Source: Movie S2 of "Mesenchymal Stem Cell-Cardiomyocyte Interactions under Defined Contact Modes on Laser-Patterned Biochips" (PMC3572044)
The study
The authors use a laser to place one neonatal rat cardiomyocyte and one rat bone-marrow mesenchymal stem cell (rMSC) in each fibronectin-coated microwell of a biochip, and examine how the two cells interact when the well shape controls the contact they can make.

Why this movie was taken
It shows a live pair in a "contact-preventive" well, a dumbbell of two circles (30 µm diameter) joined by a channel (30 µm long, 15 µm wide), 40 µm deep, meant to hinder broad contact. One panel, greyscale transmitted light; no fluorescent marker is apparent and none is stated for this movie. Cardiomyocytes were placed on the left and rMSCs on the right, but the orientation of this view and the identity of each cell in it are not stated. Culture age, frame interval and playback speed are not given; there is no clock or scale bar. The hatched border and page icon in the first frame appear to be software overlay.

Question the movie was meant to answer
What do the two cells do during the recording, and what, if anything, lies between them?

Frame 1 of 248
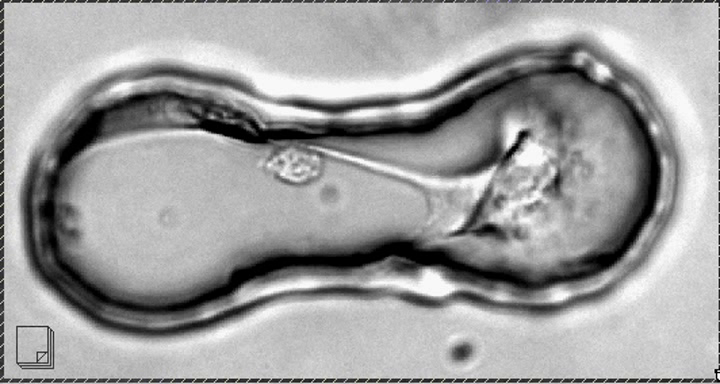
A cardiomyocyte and a mesenchymal stem cell share a fibronectin-coated dumbbell well, meant to seat one cell in each lobe and leave only the narrow channel for contact. Cardiomyocytes normally contract when calcium released from internal stores drives actin and myosin to slide in their sarcomeres. Stem cells do not normally beat, but they spread, pull on their adhesions and extend processes. In other co-cultures the two types have been joined by gap junctions or by thin membrane nanotubes. The movie tests whether such a bridge forms across the channel, and whether contraction in one cell moves or excites the other.

Here one cell is spread in one lobe, its thick, granular body drawing out a thin sheet toward the channel. The sheet's concave edges suggest it is under tension between adhesions. It tapers into a straight process running to the opposite channel wall, where dark, wrinkled material clings and is probably the second cell, flattened against the wall. A small granular body sits beside the process near that end; it could be a cell protrusion, a rounded cell or a fragment. Most of the second lobe's floor looks bare. A still cannot show which cell beats, or whether the process is continuous with both.

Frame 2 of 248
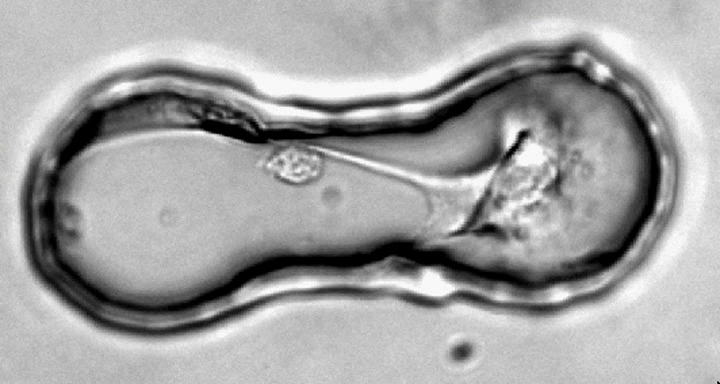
Neither cell visibly moved over this single frame step. The spread cell's body and the concave edge of its sheet hold their shape, the process stays straight and attached at the channel wall, and the small granular body beside it keeps its place. The only clear difference is the loss of the software overlay.

The unchanged straight process fits a steady balance between the cell's pull and its adhesions, though a still shape cannot prove tension. The lack of motion does not rule out beating. Neonatal cardiomyocytes in culture typically rest between brief twitches, so two neighbouring frames could both fall within the relaxed phase, or the frame interval could be too short or too long to show one. Which cell is the cardiomyocyte therefore remains open, as does whether the process joins the two cells.

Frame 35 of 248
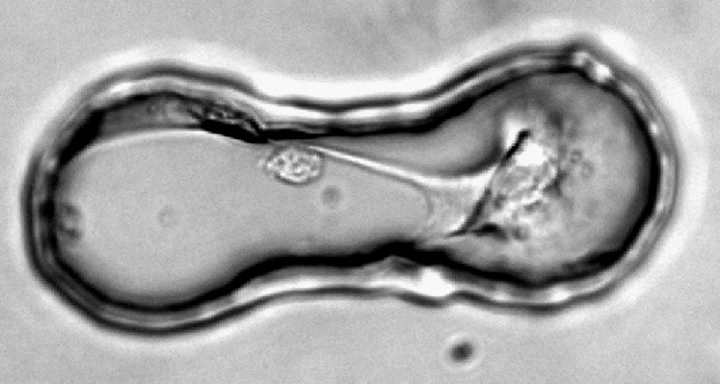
Both cells stay mechanically quiet across this interval. The spread cell keeps its outline, the concave edge of its sheet does not move, and its process stays straight and anchored at the channel wall, with no lasting retraction, advance or slackening. This fits a standing balance in which any actomyosin pull is matched by adhesions, although a stiffened, passive process would look the same. A few ring-like granules in the spread cell look slightly crisper but hold their places, so this is as likely a focus change as vesicle traffic.

The small granular body also stays put beside the process, which suggests that it is attached or settled rather than drifting freely. It could still be a rounded cell or a fragment.

No twitch is apparent, but a brief one could fall between the moments compared. Without a known frame interval, the cardiomyocyte's identity and the continuity of the bridge remain unresolved.

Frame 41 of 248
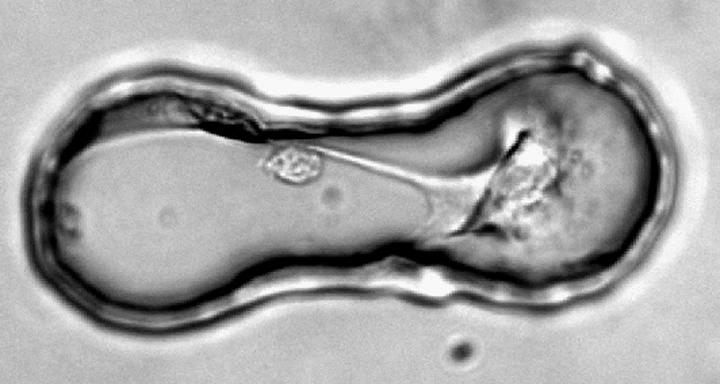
The wall-hugging cell makes its first movement at the very end of this interval. Its folds hold their pattern until then. In frame 41 they rearrange and the dark band beneath them thickens, while the well edges stay still. The granular body beside the process shifts in the same frame, by just under 0.1 µm toward the bare lobe if the well has its nominal size. Two structures moving together against fixed walls suggest a pull generated inside this cell, not focus or stage drift.

A calcium-triggered shortening by actin and myosin would fit so sudden a start after a long rest, which makes this cell a tentative candidate for the cardiomyocyte. A twitch should relax back to the resting shape, whereas slow remodelling would leave a lasting change, and no return is shown yet. The granular body's shift suggests it is attached to this cell.

The spread cell's body and sheet hold their positions. The process shows no shift that can be told from noise, so this first, partial movement does not show whether it is joined to the moving cell.

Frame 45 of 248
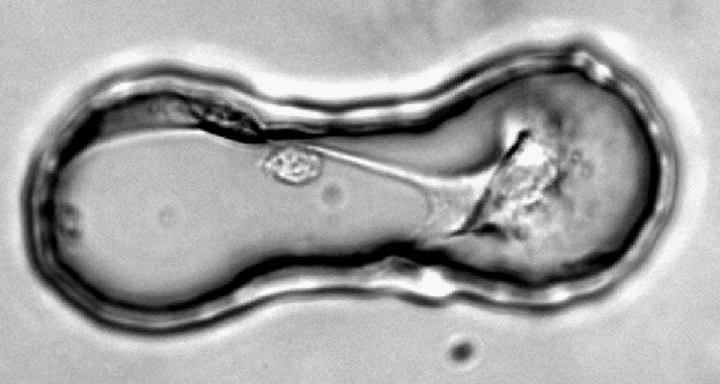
The wall-hugging cell goes from a partial to a stronger contraction here. Its folds hold the partly shifted shape until the last frame, when bright gaps open between them and the dark band beneath thins, while the well edges hold still. The granular body moves farther toward the bare lobe, to about 0.2 µm from rest if the well has its nominal size. Granules in a thin grey strip along the lobe wall, probably a stretched part of the same cell, have moved slightly the other way, toward the channel.

These opposite motions converge on the folds. That fits sarcomeres shortening in or next to the folded region after calcium release, and makes this cell a better candidate for the cardiomyocyte. A return to rest has not been shown yet.

The nearest part of the process shifts toward the moving cell by about 0.1 µm in the same frame, so some force probably passes to it, directly or through the granular body. The spread cell's sheet and body show no matching movement, so the pull seems to fade along the process or at its adhesions. This shows a mechanical link only; electrical coupling is untested.

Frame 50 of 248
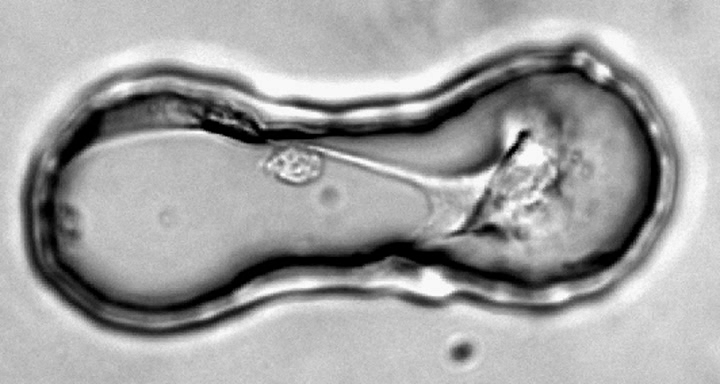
The wall-hugging cell holds its contraction and then begins to relax, making one out-and-back movement. Its folds keep the open, thin-banded shape for most of the interval, slightly past the peak. At the end the gaps between them start to close and the band thickens, about halfway back to the resting pattern, while the well edges hold still. A fast return along the same path fits calcium being pumped back into its stores and cross-bridges letting go. Crawling or remodelling would not reverse this way, so this cell becomes the likelier cardiomyocyte.

The granular body recoils toward the channel with the folds and is already close to its resting place, which supports its attachment to this cell.

The near part of the process stays displaced toward the moving cell during the hold, by less than the granular body, and its line bows sideways slightly. The process is therefore mechanically linked to the beating side. The spread cell's body and sheet do not follow, so its adhesions or the give in the process probably absorb the pull. Nothing here reports electrical coupling.

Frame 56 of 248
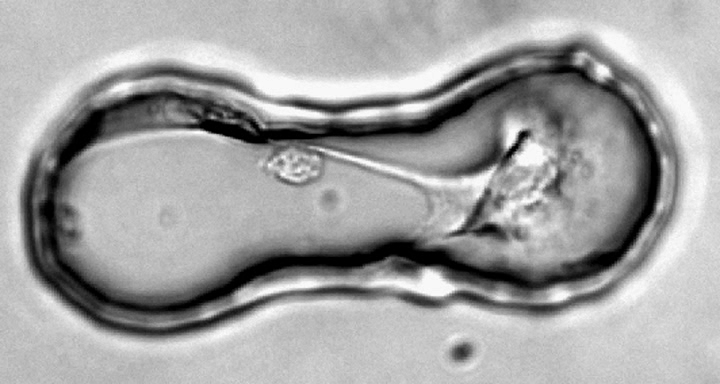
The wall-hugging cell finishes relaxing early in this interval and then rests. Its folds lose the last of their open texture within a few frames, and the dark band recovers the thickness it had before the contraction. The folds and granular body lie again where they were at the start, so this compact shape is probably the resting length and the open-fold shape the contracted one.

A complete return to the same shape fits a cardiomyocyte between beats, when calcium has been pumped back into its stores and the cross-bridges have let go. One beat followed by rest does not establish a rhythm, so the identification stays tentative.

The near end of the process also returns to its place, so its earlier shift was an elastic response to the contraction and left no lasting slack. The spread cell's body and sheet hold still throughout. With both cells now quiet, this interval offers no new test of how far a pull travels or whether the cells are electrically coupled.

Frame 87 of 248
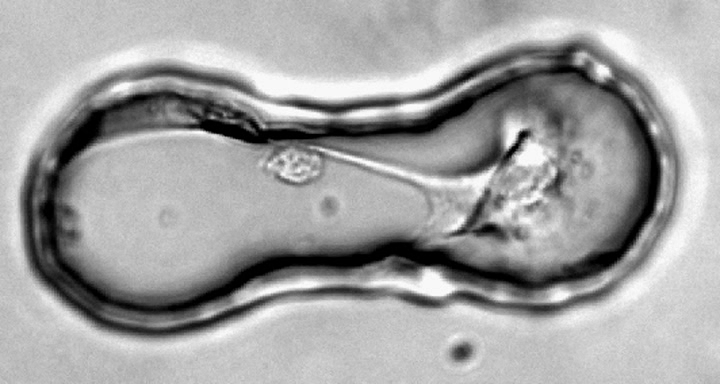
The wall-hugging cell stays at rest throughout this longer interval, with its folds compact and the attached granular body holding its place. This supports the earlier reading that this is the resting length and that the open-fold shape was the contracted phase. If the cell is a cardiomyocyte, its calcium is probably low and its sarcomeres relaxed. Its activity so far is one contraction between two longer quiet periods, which fits slow or irregular beating. A regular rhythm is not shown.

The spread cell also keeps its outline, and its process remains straight and anchored, so the earlier tug left no delayed retraction or slackening. The link between the process and the moving cell therefore survives a contraction without visible damage. With neither cell moving, this rest adds nothing on whether the process is continuous with both cells, or on electrical coupling.

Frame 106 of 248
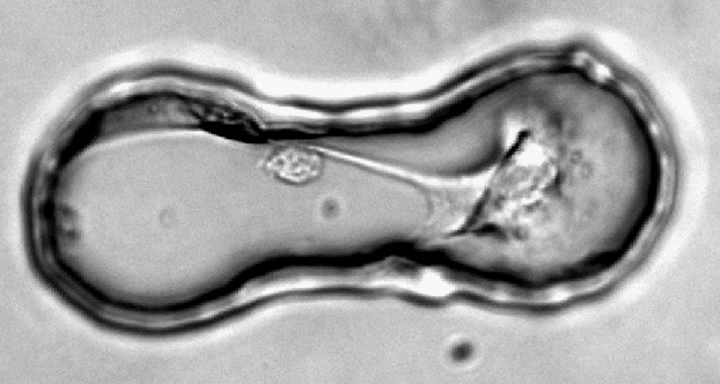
The wall-hugging cell starts a second contraction after a long rest. Its folds hold the resting pattern through almost the whole interval. In the last frame they rearrange and the dark band beneath them thickens, while the well edges stay still. This is the same first change as in the earlier contraction, and granules in the thin strip along the lobe wall again move toward the channel. A new calcium release, letting sarcomeres in or beside the folded region shorten, would explain both.

A recurrence after rest strengthens this cell's candidacy as the cardiomyocyte, though relaxation has yet to follow this time, and two contractions do not establish a rhythm.

The granular body responds in the same frame, by just under 0.1 µm toward the bare lobe if the well has its nominal size, so its attachment to this cell holds up. The process shows at most a faint shift in the same direction, no larger than its changes at rest. The spread cell's body and sheet do not move, so this early phase does not yet show a pull reaching it.

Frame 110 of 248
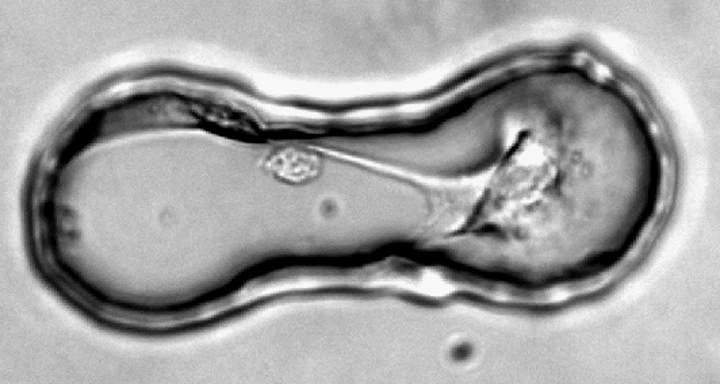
The wall-hugging cell contracts more strongly at the end of this interval. Its folds and the thick dark band hold their first shifted shape for several frames. In the last frame the band thins and bright gaps open between the folds, while the well edges stay still. This is the same two-step change, in the same order, as in the first contraction, so it is the beat approaching its peak. The speed fits shortening driven by calcium and is too fast for ordinary crawling or spreading.

The granular body is carried toward the bare lobe with the folds, to about 0.2 µm from rest if the well has its nominal size. Two contractions moving it by nearly the same amount make an attachment to this cell likely.

The near part of the process shifts the same way in the same frame, by a little over 0.1 µm, so a pull again reaches it. The spread cell's body and sheet keep their places, so most of the pull is lost before the body. Electrical coupling remains untested.

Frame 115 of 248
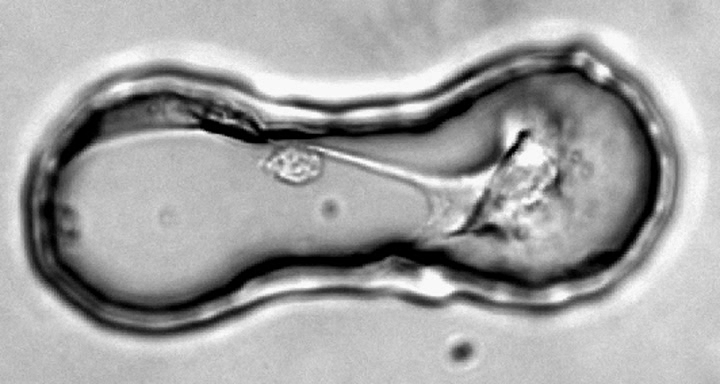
The wall-hugging cell passes its peak and begins to relax, repeating the course of its first contraction. Its folds keep the open, thin-banded shape through most of the interval, already slightly past the maximum. In the last frame the gaps between them narrow and the dark band thickens, partway back to the resting pattern, while the well edges stay still. The hold followed by a quick return fits calcium staying high for a moment and then being cleared. The repeat strengthens this cell's candidacy as the cardiomyocyte over slow crawling or remodelling.

The granular body follows closely. It stays displaced during the hold and recovers more than half the distance as the folds close, so it behaves as something fastened to this cell.

The process also stays shifted toward the moving cell during the hold and eases back as the folds relax. Its movement is smaller than the granular body's, and the spread cell's body and sheet do not visibly share it, so the pull fades along the way. Without a known frame interval, no beat duration can be given.

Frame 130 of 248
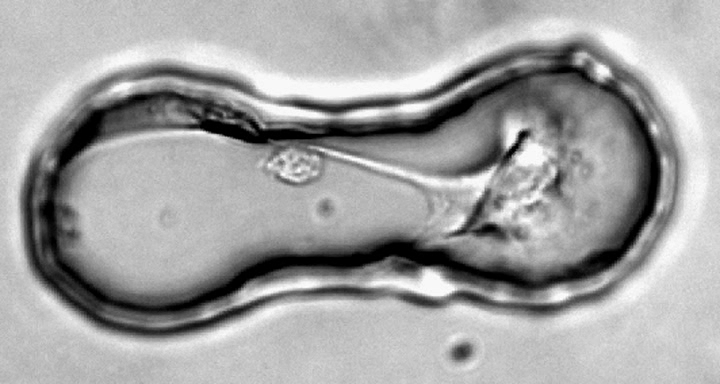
The wall-hugging cell completes its relaxation early in this interval and then goes quiet. Its folds close and the thick dark band returns within the first few frames, after which nothing in the cell moves. The granular body and the near part of the process come back to their resting places with it. This finishes a second full out-and-back cycle and confirms the compact shape as the resting state, with calcium probably low and sarcomeres relaxed. Two contractions separated by a long pause fit a slowly beating cardiomyocyte, though no rhythm is established.

Late in the interval, a small out-of-focus particle in the channel drifts slightly toward the bare lobe, while the granular body beside the process stays put. This supports the body being attached rather than suspended, and its return with the folds points to the wall-hugging cell as at least one of its anchors.

The spread cell holds still throughout. With no contraction after the early recoil, the rest of the interval adds no test of coupling across the channel.

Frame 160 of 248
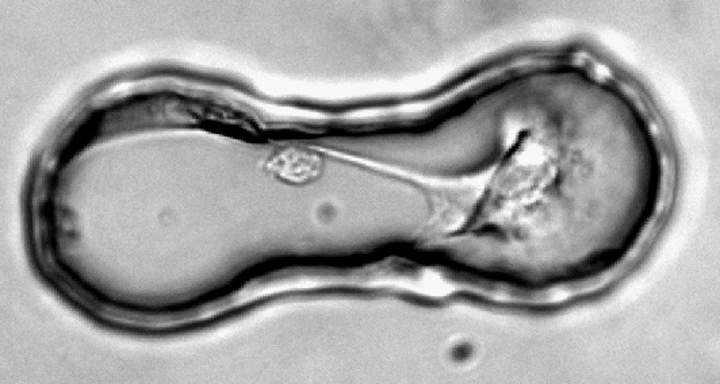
The wall-hugging cell rests throughout this interval. Its folds stay compact and the dark band beneath them keeps its thickness to the last frame, where a very slight shift is shared by the well edges and so is not a contraction. The cell is therefore still in the relaxed state that followed its second beat, with calcium probably low and cross-bridges detached if it is the cardiomyocyte.

This pause already exceeds the time from the start of the first contraction to the start of the second beat's rise only if measured loosely, so it does not yet separate slow regular beating from irregular beating.

The granular body holds its place. The spread cell keeps its concave sheet edge, and its process stays straight and anchored. The process moved only when the wall-hugging cell contracted, and its stillness now supports that cell as the source of the earlier tugs. With both cells quiet, neither the reach of the pull nor electrical coupling is tested here.

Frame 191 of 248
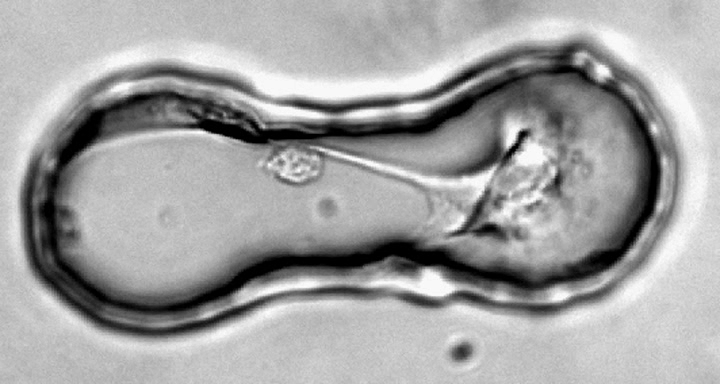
The wall-hugging cell remains at rest, with its folds compact and the thick dark band beneath them unchanged throughout. This fits relaxed sarcomeres, with calcium probably held in its stores. The pause since the second contraction is now longer than the one between the first two, so if this is the cardiomyocyte, its beating is irregular or slowing and not evenly paced.

The spread cell also shows no contraction. Its body, the thin sheet's concave edge and the straight process keep their positions, which fits stable adhesions balancing any steady pull. The granular body stays beside the process, still probably attached. With neither cell active, this rest adds nothing on how far the earlier pulls travelled or on whether the cells are electrically coupled.

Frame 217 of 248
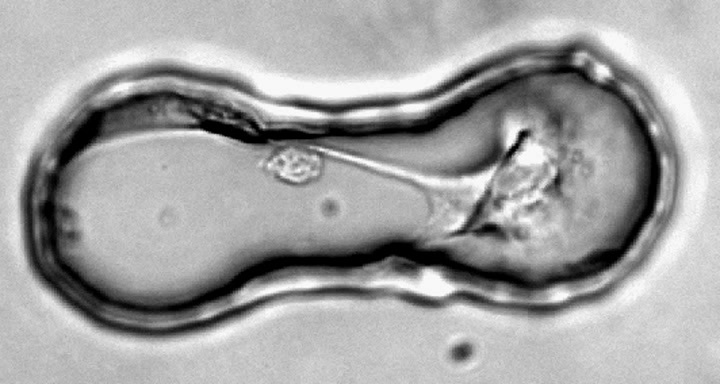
The wall-hugging cell rests through nearly all of this interval and begins a third contraction in its last frame. Its folds stay compact until then, when they change pattern slightly and the granular body shifts faintly toward the bare lobe, while the well edges hold still. This resembles the first step of both earlier contractions and probably follows a new calcium release. It comes after a much longer rest than the one before the second beat, so the beating is not evenly spaced.

The out-of-focus particle in the channel wanders back and forth by small steps with little net travel, as expected for Brownian motion in nearly still medium. The granular body and the process show no comparable wandering, which supports both being held by adhesions or cell attachments rather than suspended. Whether the granular body is a cell, a protrusion or a fragment is still unclear.

The spread cell keeps its sheet and straight process in place. The movement so far is too slight to show whether a pull reaches them.

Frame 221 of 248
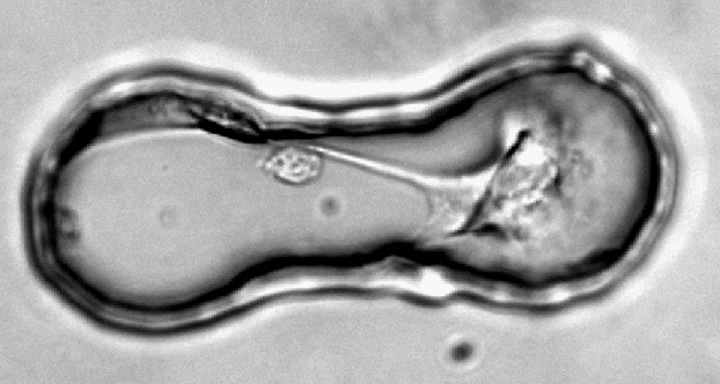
The wall-hugging cell contracts strongly. Its folds hold their first, slight change until the last frame, when bright gaps open between them and the dark band beneath thins and moves toward the bare lobe, while the well edges hold still. This is the shape change of the two earlier contractions, so it strengthens this cell's candidacy as the cardiomyocyte. A return to the compact shape has yet to follow.

The channel end of the folds and the granular body both move toward the bare lobe, the body by nearly 0.2 µm if the well has its nominal size. Granules in the thin strip along the lobe wall move slightly the opposite way, toward the channel. The motions converge, which fits sarcomeres shortening in or beside the folded region after calcium release.

The near part of the process is drawn toward the moving cell by almost as much as the granular body, so the pull crosses at least part of the channel. It fades toward the spread cell: any shift of the sheet is only slightly above noise, and the spread cell's body does not move. This is passive pulling as far as can be seen; electrical coupling remains untested.

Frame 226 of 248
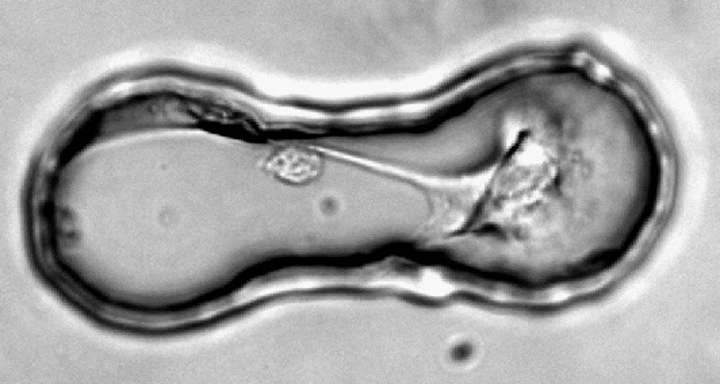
The wall-hugging cell holds its contraction and then begins to relax. Its folds stay open, with the dark band drawn toward the bare lobe, for most of the interval. In the last frame the gaps close and the band thickens, but the folds have not fully returned to the resting shape, while the well edges hold still. This partial return fits calcium being pumped back into its stores, cross-bridges detaching and elastic recoil beginning to restore the resting length. The sequence repeats the earlier contractions and supports this cell as the cardiomyocyte.

The granular body recoils with the folds and has covered about half the distance back.

The process stays displaced toward the moving cell during the hold and is nearly back at rest by the last frame. It therefore follows the contraction and the recoil, with a smaller movement than the granular body's on average along its length. A slight shift of the spread cell's sheet does not follow the recoil promptly, so it could be slow settling instead of a response to the beat. The spread cell's body does not move, and electrical coupling is untested.

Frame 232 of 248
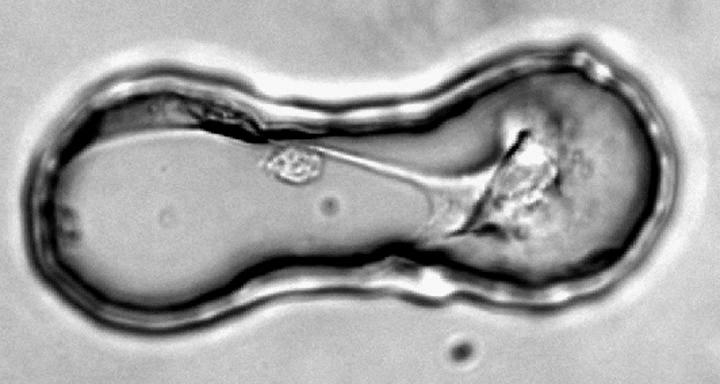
The wall-hugging cell completes its relaxation and comes to rest. Its folds are still partly open at first, then settle nearer the channel with a thicker dark band, and by the end they match the shape held before this contraction. That fits calcium back in its stores and relaxed sarcomeres if this is the cardiomyocyte. A third full return to the same shape confirms it as the resting length, though three beats with unequal gaps set no rhythm.

The thin grey strip along the lobe wall, bounded by a smooth, concave edge running into the folds, is probably this cell's stretched part. Its granules ease back from the channel as the folds relax, which links it to the contracting region, although wall shading contributes to its contrast.

The granular body completes its recoil with the folds, as an attached structure would. The process is back at its resting position, and the spread cell's body holds still, so nothing in this relaxation shows a response generated by the spread cell itself.

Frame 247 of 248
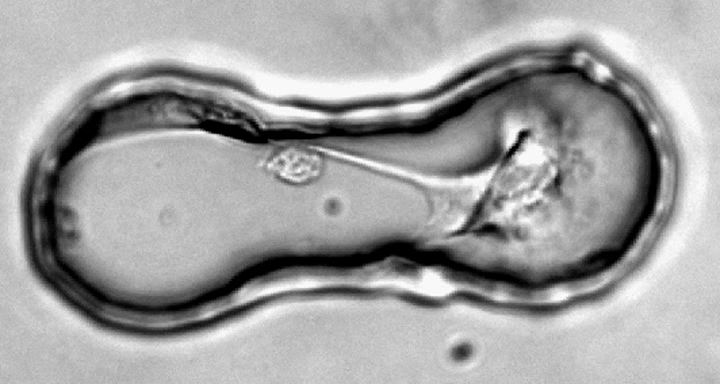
The wall-hugging cell ends the recording at rest, its folds compact, the dark band beneath them thick, and the concave edge of its probable thin strip still. If it is the cardiomyocyte, its sarcomeres are probably relaxed and its calcium low, and its activity over the movie amounts to three brief, unevenly spaced contractions. Full returns to this shape make that identity likely but do not prove it.

The spread cell has never visibly twitched, which suits a stem cell but could also describe a quiescent cardiomyocyte. Its straight process still reaches the wall near the folds, with the granular body close beside it, while the suspended particle drifts only slightly toward the spread cell.

A process therefore spans the channel throughout. Its end near the folds moved toward the wall-hugging cell in each contraction, so it is mechanically tied to that cell, directly or through the granular body. Whether the two membranes fuse, touch or are joined only by that body is unresolved. The spread cell's body stayed still, and electrical or molecular exchange would need dye transfer, calcium imaging or junction labelling to test.

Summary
A cardiomyocyte and a stem cell share a dumbbell well, and the cell against one wall contracts three times. The frame interval is unknown, so times are frame numbers. Contractions start at frames 41, 106 and 217. Each rises in two steps, peaks near frames 45, 110 and 221, and has returned to rest by about 52-56, 117 and 230-232. In each, the dark folds open and the band beneath them thins, then both recover, probably as calcium is released and cleared. The cell rests between beats, including at frame 160. The granular body is carried about 0.15-0.2 µm toward the contracting cell each time, if the well has its nominal size. The near part of the spread cell's process follows by about 0.1-0.2 µm at the peak. The spread cell's body never visibly twitches, and its sheet changes position by only about 0.1 µm over the whole movie.

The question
The movie answers this partly. The wall-hugging cell beats three times (frames 41-52, 106-117 and 217-232), making it the likely cardiomyocyte; the spread cell stays still, as a stem cell might, but neither identity is proven. A thin process from the spread cell's sheet crosses the channel and reaches the wall near the folds, with a small granular body beside it, in every frame from 1 to 247. It is mechanically linked to the contracting cell, because its near part is drawn toward that cell in all three beats and returns afterwards. The movement fades toward the spread cell, whose body does not follow. Whether the process fuses with the other cell, touches it or is joined through the granular body is unresolved, and electrical or molecular coupling is untested.

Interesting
First, the beats are unevenly spaced: 65 frames separate the first two starts and 111 the next two. Confidence in the spacing is high, but three beats cannot define a rhythm, and the picture renews only every few frames. Isolated mouse cardiomyocytes also vary widely, with mean intervals from 0.12 to 5.3 s [PMC8178324]. A longer recording with the true interval and calcium imaging would show whether the pacing is irregular.

Second, the pull crosses a channel meant to hinder broad contact. The granular body moves most, the near process usually less, and the spread cell's body not measurably. Confidence is high for the granular body and moderate for the process, whose faint texture makes sliding along its length hard to measure. The process may act as a compliant tether, with adhesions taking up the load. Cutting it with a laser, or traction imaging on both sides, would test this.

Third, the strip along the lobe wall moves toward the channel while the channel end of the folds and the granular body move the opposite way. The contractile region is therefore probably in or beside the folds. Confidence is moderate, because the motions are small and the folds also change focus. Sarcomere labelling would locate it. The granular body is probably attached to this cell, as a protrusion, rounded cell or fragment; nuclear and membrane dyes would show which.

